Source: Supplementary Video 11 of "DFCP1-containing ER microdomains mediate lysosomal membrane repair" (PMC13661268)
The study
The authors damage lysosome membranes in cultured human cells, mainly with the drug LLOMe, and test what PI3P and DFCP1 do in the response. DFCP1 is an ATPase already known to bind PI3P and to sit on domains of the endoplasmic reticulum (ER).

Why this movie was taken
To look at DFCP1 and damaged lysosomes together at high resolution. The cells are U2OS cells lacking their own DFCP1 and stably expressing mNeonGreen-DFCP1, transfected with LGALS3-mCherry (galectin-3, used as a marker of damaged lysosomes). They are imaged live by Lattice-SIM in the presence of LLOMe. Green should be DFCP1 and red LGALS3; the frames carry no channel labels. The view is a single 3D-rendered box with axes in nm (Y ticks every 600 nm, to 4,800). Images are about 5 s apart; the printed clock runs from 00:00 to 05:07.979 (min:s). When LLOMe was added relative to this clock is not stated.

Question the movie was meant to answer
How is DFCP1 arranged relative to damaged lysosomes, and does that arrangement change over time?

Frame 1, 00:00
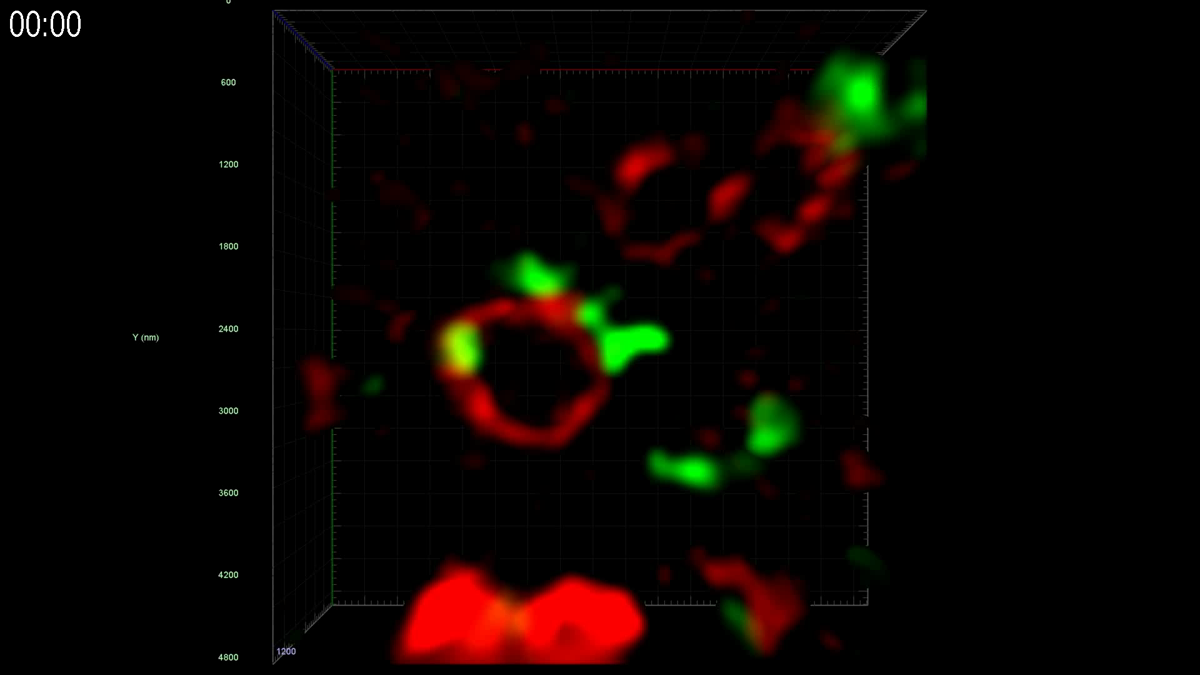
A lysosome keeps its acid and hydrolases behind a single membrane whose inner face is lined with glycoproteins. LLOMe, converted inside the lysosome by cathepsin C into membrane-disrupting polymers, breaches that barrier; cytosolic galectin-3 can then reach and bind the exposed luminal sugars. Cells are known to answer with ESCRT repair, lipid delivery from the ER and, if repair fails, lysophagy. DFCP1 binds PI3P through its FYVE domains and associates with the ER through a separate region, so it could act where ER meets a PI3P-bearing membrane. In starvation it marks omegasomes, where autophagosomes form. The movie asks where it sits on damaged lysosomes and whether that changes.

Damage is already under way at clock zero: LGALS3 outlines a nearly complete ring about 1.2 µm across, presumably one lysosome, with fainter, broken rings nearby and a very bright LGALS3 mass at the edge of the volume. DFCP1 does not coat the ring. It forms separate patches: one overlapping the LGALS3 rim, others abutting it, including one that extends outward, perhaps along ER. Further DFCP1 structures lie away from this lysosome. The overlap could partly be projection through depth. Neither ER nor PI3P is labelled, so contact with either remains inferred.

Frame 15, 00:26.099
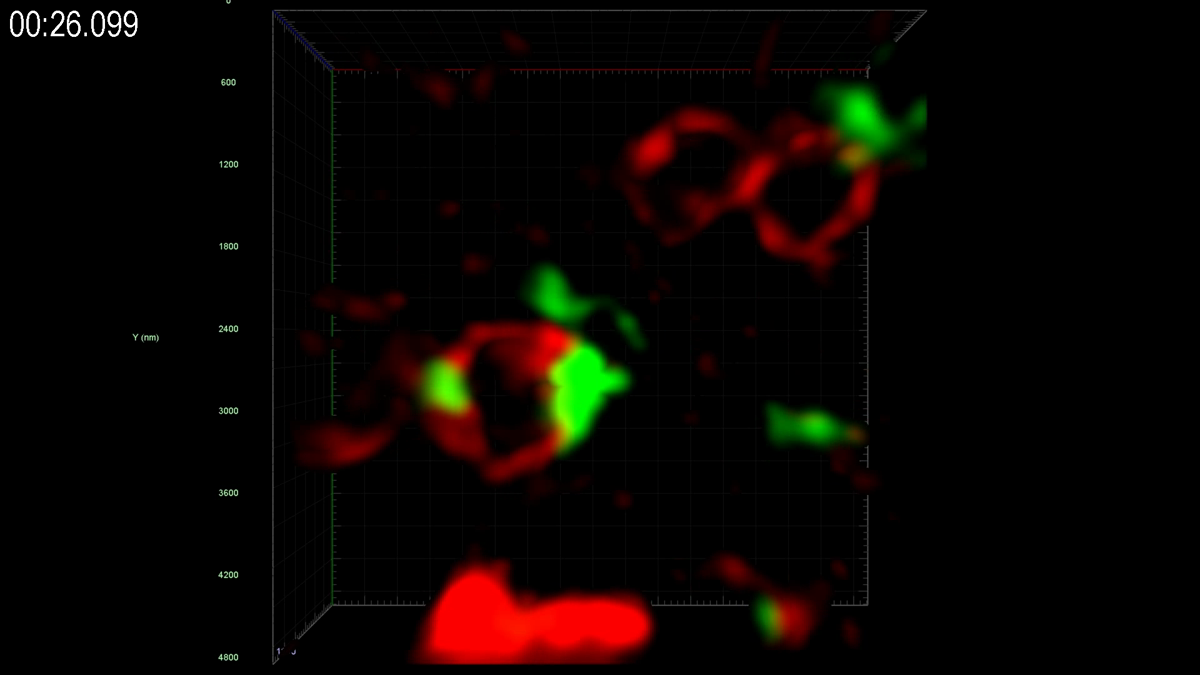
The lysosome's DFCP1 is rearranging from a projection into a broad cap along one flank of the damaged membrane. Within about 5 s the outward-pointing structure swings to lie along the LGALS3 rim, too fast to need new assembly, so probably an existing DFCP1-bearing membrane reoriented. Over roughly the last 10 s it thickens and spreads to about 0.8 µm of rim. PI3P on that flank could be capturing more DFCP1, or neighbouring DFCP1 structures could be coalescing; rotation of a sheet in depth could add to the apparent growth.

The opposite patch stays compact and travels with the lysosome as it shifts a few hundred nanometres, which favours real attachment over chance overlap. A thin curved DFCP1 strand now extends from the upper patch, consistent with tubular ER, though unproven. Most of the rim remains DFCP1-free, so damage sensed by LGALS3 is not sufficient for uniform coating. Two neighbouring LGALS3 rings appear more complete, perhaps from movement in depth.

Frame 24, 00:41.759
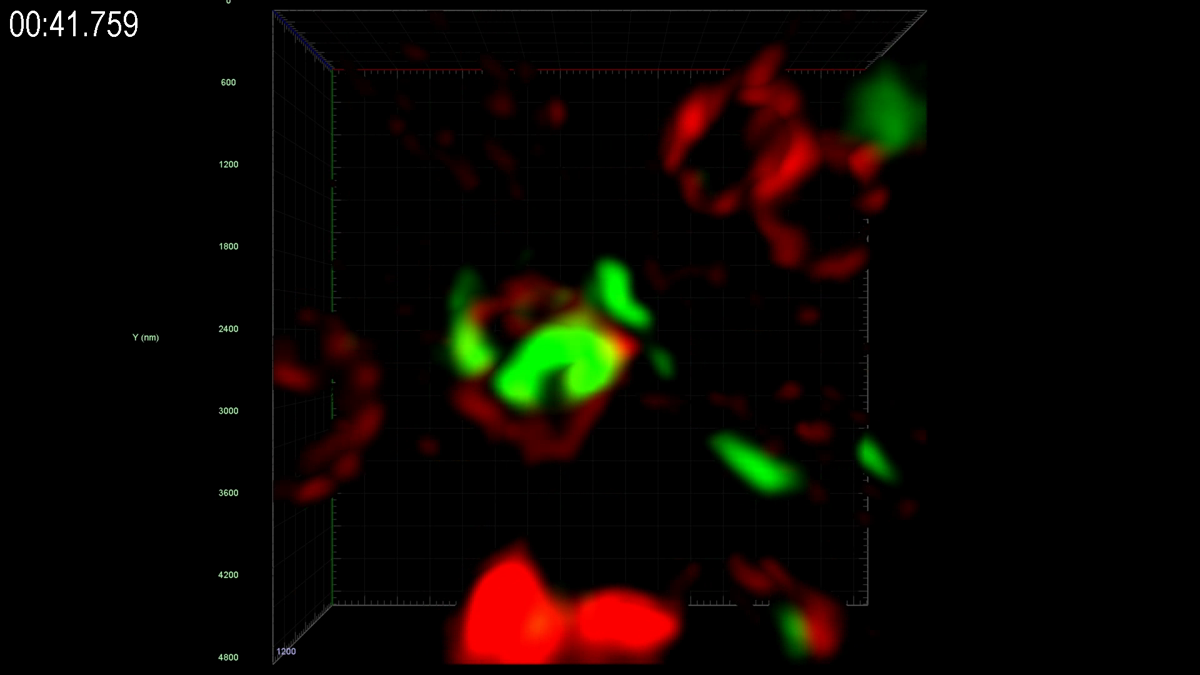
The lysosome's main DFCP1 domain moves from the flank onto the broad face of the damaged membrane over about 10 s, revealing a curved band about 1 µm across, with a DFCP1-poor notch on its concave side. The "cap" was therefore probably a curved sheet or thick band seen partly edge-on, so some of its earlier apparent growth may have been rotation. Yet the total DFCP1 signal at this lysosome rises by nearly half in this interval and is now about twice that at clock zero, so recruitment, or DFCP1 arriving from another depth, probably accompanies the turn; a face-on sheet would also display more signal.

The brightest LGALS3 segment stays against one end of the band, and the opposite DFCP1 patch remains on the rim while both shift the same way around it. That fits a lysosome tumbling with attached DFCP1 domains, though the band moves farther and may also slide or remodel. The band's shape recalls starvation omegasomes, but nothing here shows a phagophore.

The upper DFCP1 patch keeps close to the lysosome while its strand shrinks to a separate-looking fragment, perhaps a thinned tubule below detection.

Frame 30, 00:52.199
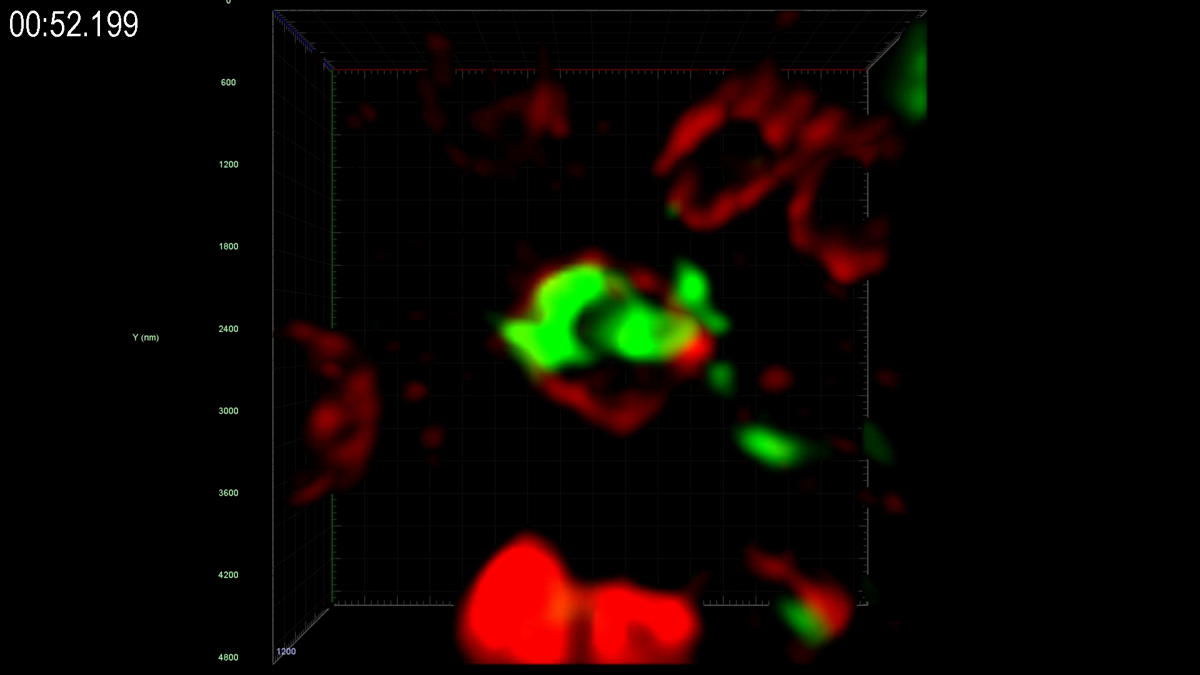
The lysosome's separate DFCP1 domains come together into one nearly continuous, ring-like array. After about 5 s the band's notch has become a DFCP1-poor centre almost encircled by signal; by 52 s the band meets the formerly separate rim patch, and together they span most of the lysosome's width. The patches may be fusing or sliding together over a fluid membrane, but tumbling could also superimpose domains at different depths. The ring recalls starvation omegasomes more closely than the band did, though the hole could be a fold or the gap between two arms.

The lysosome moves about 0.5 µm, and the DFCP1 array, the LGALS3-rich spot at its end and the upper DFCP1 patch travel with it, while the neighbouring LGALS3 rings move less. This strengthens the case for tethering, including for the upper patch that only abuts the rim. The opposite LGALS3-positive margin still lacks DFCP1, so the assembly remains polarised.

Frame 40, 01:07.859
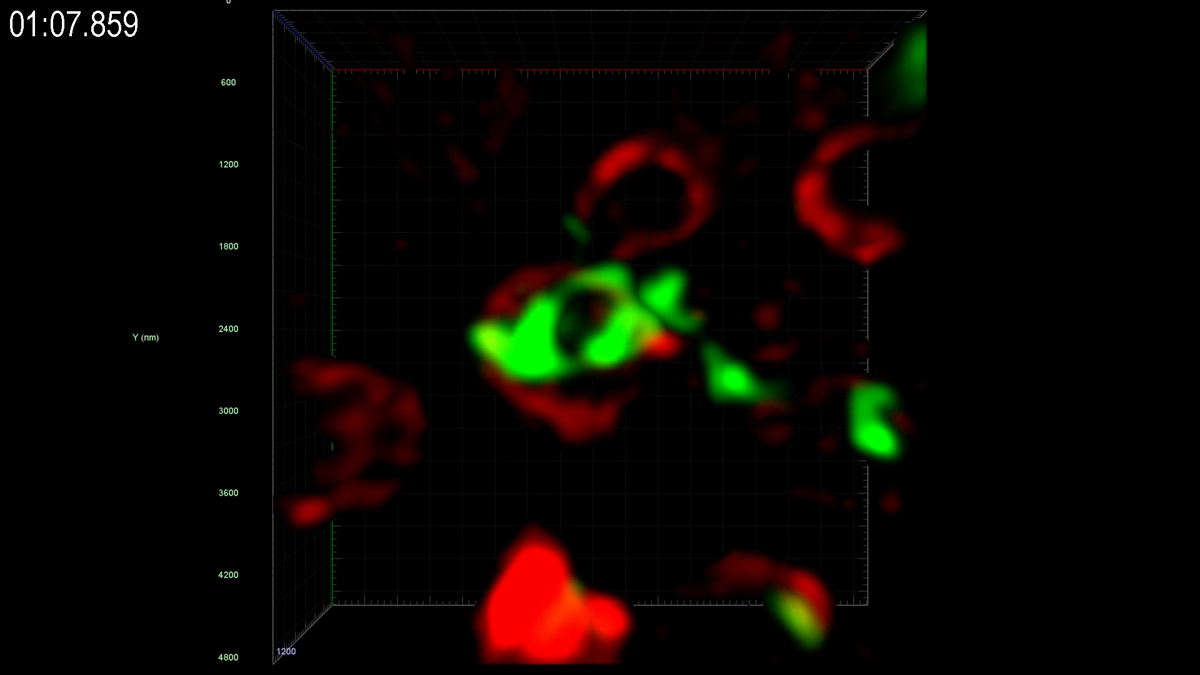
The DFCP1 domains on the lysosome resolve into a clearer ring around an opening about 0.4–0.5 µm wide. Five seconds into the interval they look like two arms flanking a winding gap; the gap then widens and rounds as DFCP1 bridges its upper side. Persistence of the opening makes a chance fold less likely, although tilting could still contribute. The ring may enclose a membrane region poor in PI3P or ER contact. Faint LGALS3 lies inside it, and the lysosome's lower margin remains DFCP1-free.

The upper DFCP1 patch briefly joins the distant DFCP1 structure through a continuous strand roughly 1 µm long. The strand shortens and then shows a gap, while its far body ends about 0.5 µm nearer the lysosome. This supports the earlier thinned-tubule interpretation and suggests a mobile, probably ER-derived connection, with scission or loss of detectable DFCP1 both possible.

A neighbouring LGALS3 ring drifts closer with a small DFCP1 spot staying near its margin, so local association is not unique to one lysosome.

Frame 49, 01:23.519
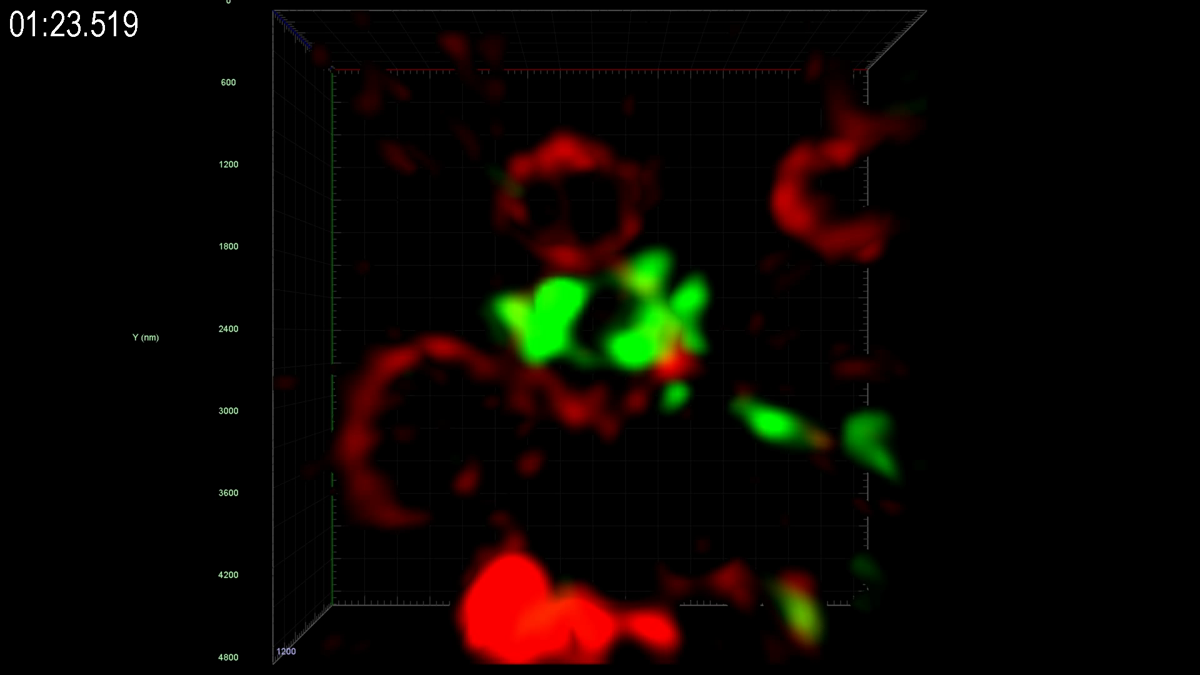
The DFCP1 ring on the lysosome opens: its upper bridge peels into a spur within about 5 s, then rounds into a knob attached to one arm. Two thick DFCP1 domains remain across the gap, joined mainly by a thin lower strand. The ring noted earlier was therefore probably a transient arrangement of mobile domains, not a stable omegasome-like rim. DFCP1 may be redistributing along flexible ER, though tilting could exaggerate the opening.

The upper patch begins to rejoin the distant DFCP1 body by 01:13, through a faint strand that becomes strong and beaded at 01:18, then loses it within about 5 s. A small fragment stays beside the lysosome while the distant body ends farther away. Repeated joining and parting, now with displacement, fits a tether under tension, although scission and thinning below detection remain indistinguishable.

Two LGALS3-positive neighbours now abut this lysosome, or overlap it in projection. Both remain almost DFCP1-free, the upper one keeping only its faint spot, so recruitment differs among damaged lysosomes, perhaps with their PI3P or repair stage.

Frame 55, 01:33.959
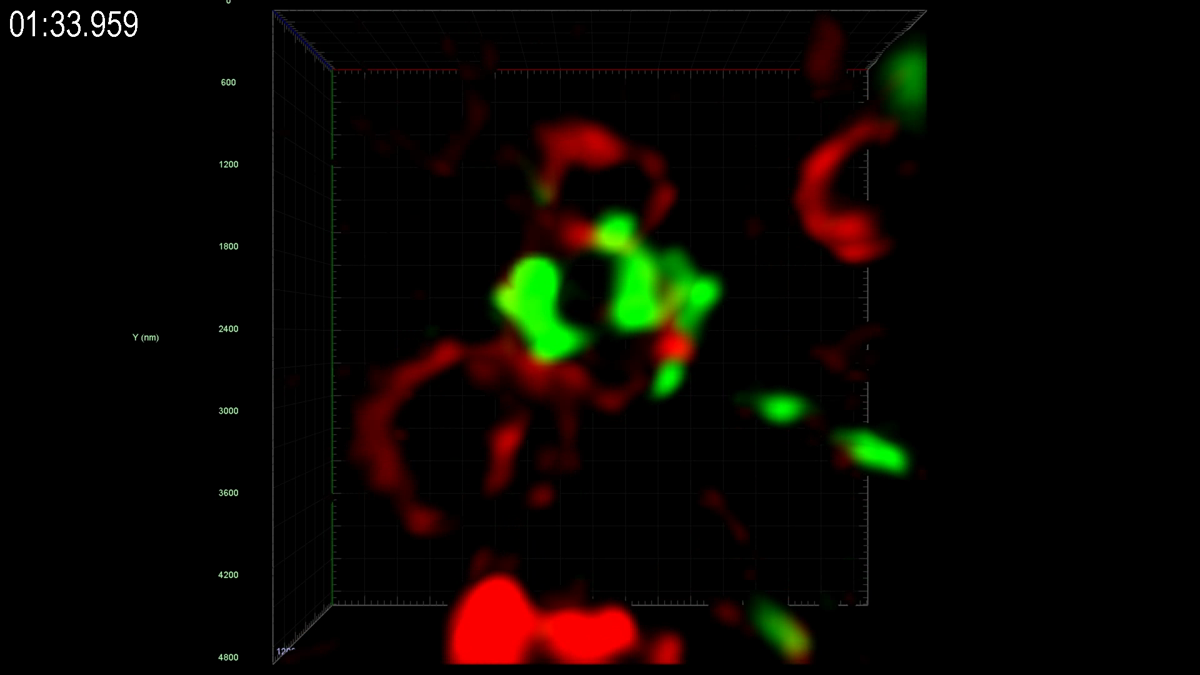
The lysosome's DFCP1 ring finishes opening. The thin lower strand fades and is gone by 01:34, leaving two thick domains facing each other across the gap. The far domain gains a foot where the strand had attached, so the strand may have retracted into it rather than dispersed, though tilting could also expose this shape. The large domains persist while their thin connections come and go, as expected if stable PI3P-rich or ER-bound patches are linked by flexible membrane.

The knob on the other arm advances about 0.3 µm, more than the array's own drift, reaching the neighbouring lysosome's LGALS3 rim within 5 s and still overlapping it at 01:34. One DFCP1-bearing membrane may therefore touch two damaged lysosomes, although overlap in depth could mimic this.

The small fragment stays against the LGALS3-rich spot, but its strand to the distant body does not re-form, so that link remains undetectable for now.

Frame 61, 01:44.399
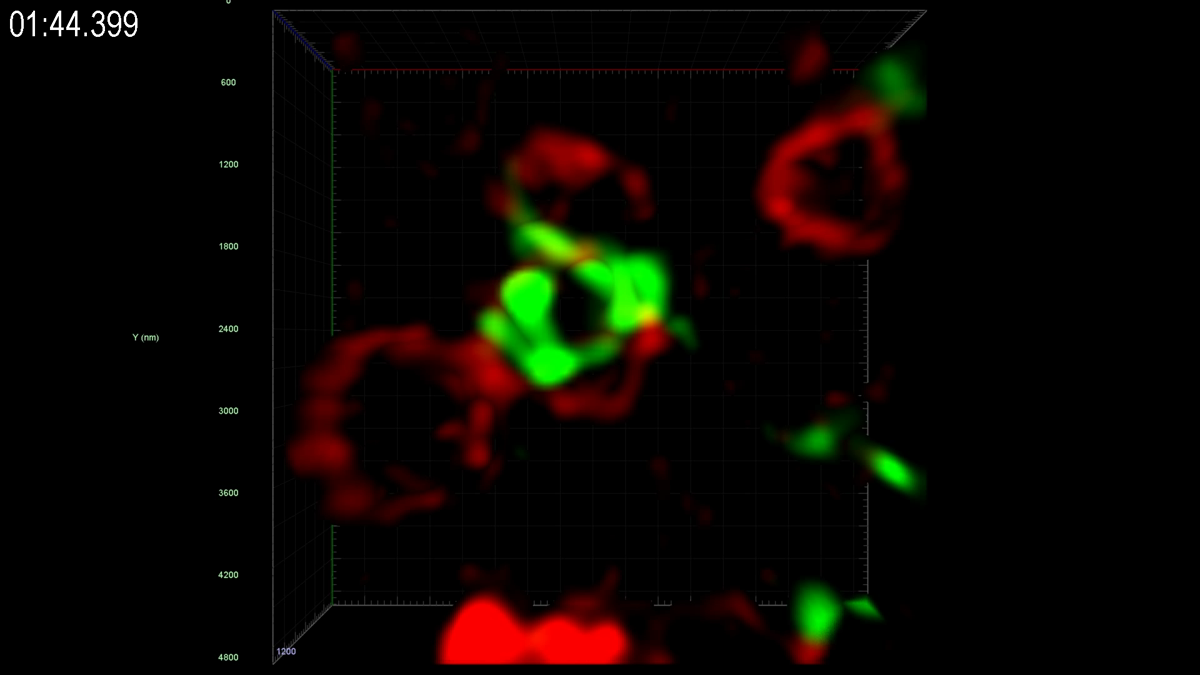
The lysosome's DFCP1 array closes again into a ring, by reconnecting domains that were already there. The foot on the far domain sends out a short spur by 01:39, and five seconds later a thin strand reaches nearly to the LGALS3-rich spot beneath the opposite arm. Regrowth from the same foot supports the earlier retraction idea. The opening noted before was therefore reversible, and the ring a recurring configuration rather than a single passing one.

On the upper side, DFCP1 spreads from the knob along the neighbouring lysosome's LGALS3 rim. By 01:44 it forms an oblique band whose tail meets the faint DFCP1 spot on that neighbour's margin, strengthening the case for one DFCP1-bearing membrane spanning two damaged lysosomes, depth overlap aside.

The far domain also resolves into two limbs joined at the foot, so the "thick domains" may be bundled or folded strands, probably ER-derived, though tilting could help expose them. Meanwhile the fragment by the LGALS3-rich spot shifts and dims, still unlinked to the distant body.

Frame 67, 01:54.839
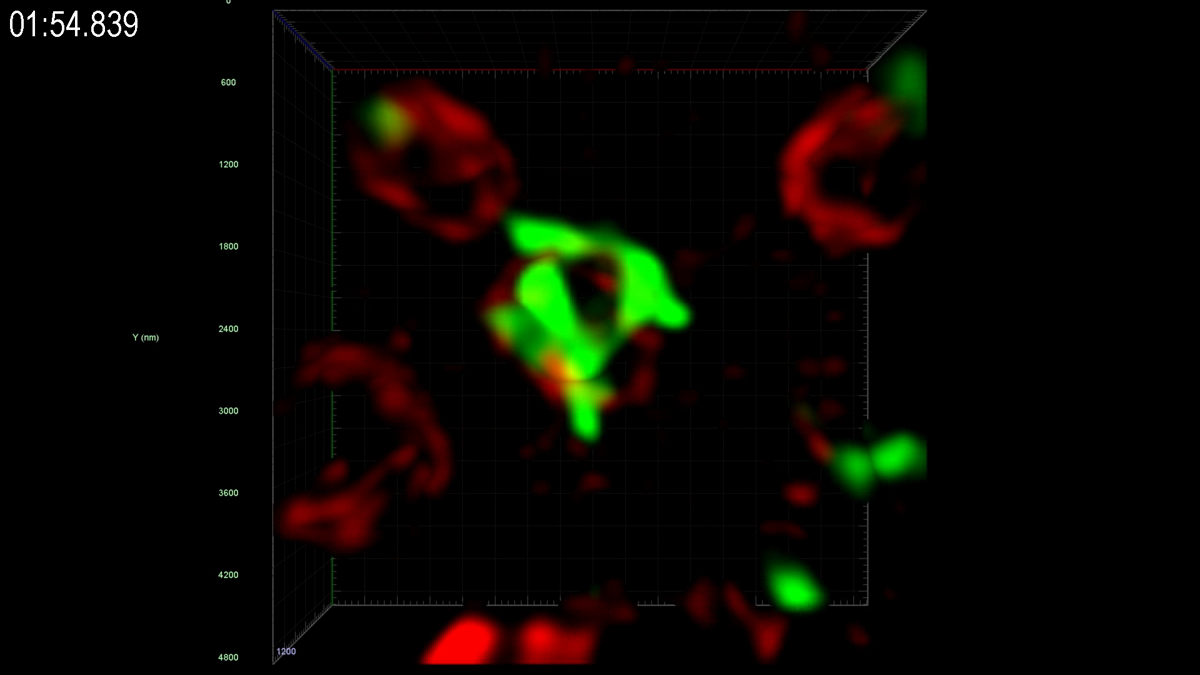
The damaged lysosome parts from its two LGALS3-positive neighbours and keeps nearly all of its DFCP1. The upper neighbour moves off by roughly 1 µm, mostly in the last 5 s, carrying only its own small DFCP1 spot. The tail that met this spot is gone by 01:49, and the oblique band stays behind, its tip just reaching the departing rim. The earlier idea of one DFCP1-bearing membrane spanning both lysosomes is therefore weakened: the link was at most a brief contact or thin tether, or partly depth overlap.

The array stays joined as the thin lower strand thickens into a firm junction, and DFCP1 now frames a narrower, roughly triangular opening. The LGALS3-rich spot beside the opposite arm fades by 01:49, and an equally bright one stands about 0.8 µm away beneath the foot by 01:55. The lysosome may have turned, or this may be a different spot. Within the last 5 s, a process about 0.4 µm long appears from the foot beyond the LGALS3 rim, while a knob projects from the opposite arm. Both could be extending ER-derived membrane or pre-existing strands swinging into view. Much of the lower rim still lacks DFCP1.

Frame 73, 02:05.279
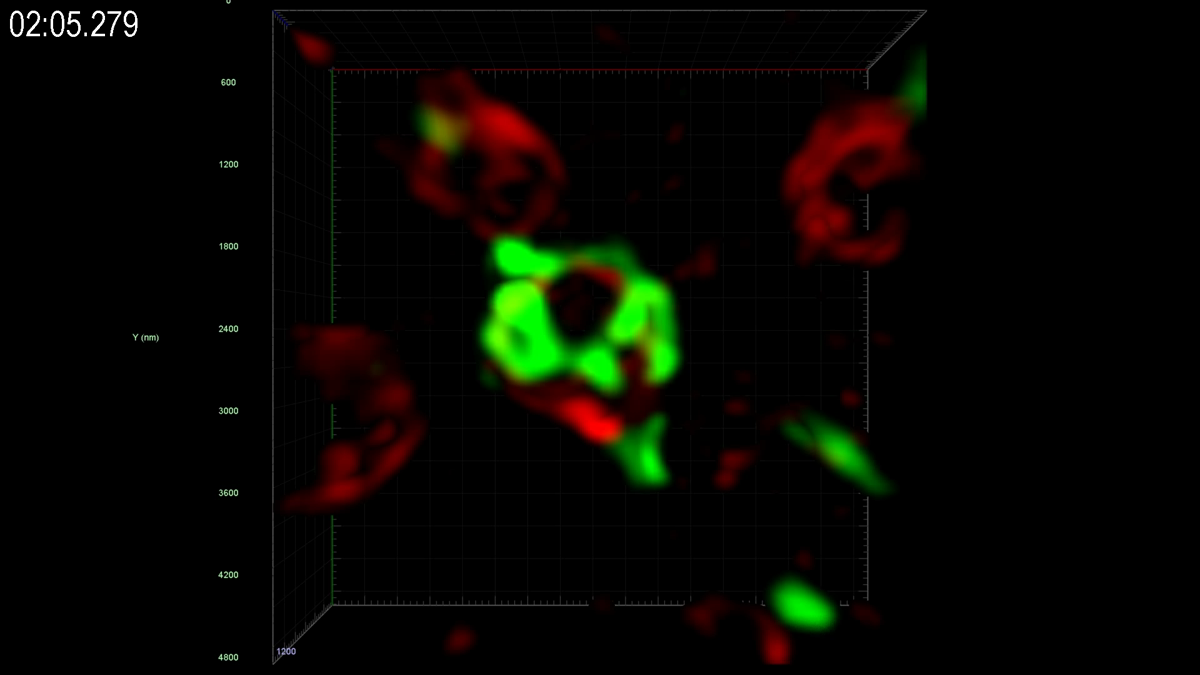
The lysosome's DFCP1 array loosens into smaller loops and strands, while its outward process parts from the rest. At 02:00 the process is still joined by a narrow neck. By 02:05 it is a separate forked fragment beside the LGALS3-rich spot, about 0.3 µm from a short DFCP1 stump. Scission, or a tubule thinned below detection, would both fit.

The two main domains resolve into paired limbs, one pair enclosing a small DFCP1-poor hole, which supports bundled strands over solid patches. The main opening widens to about 0.5 µm, and LGALS3 now lines its upper edge. The DFCP1 may therefore partly encircle the damaged lysosome, with the dark centre its lumen rather than a PI3P-poor patch, though tilting could contribute.

The upper neighbour swings back about 0.4 µm, and its LGALS3 margin keeps meeting the oblique band's tip, narrowing to a thin strand there at 02:00. The earlier note discounted a link between the lysosomes too readily: a flexible tether remains plausible, depth overlap aside.

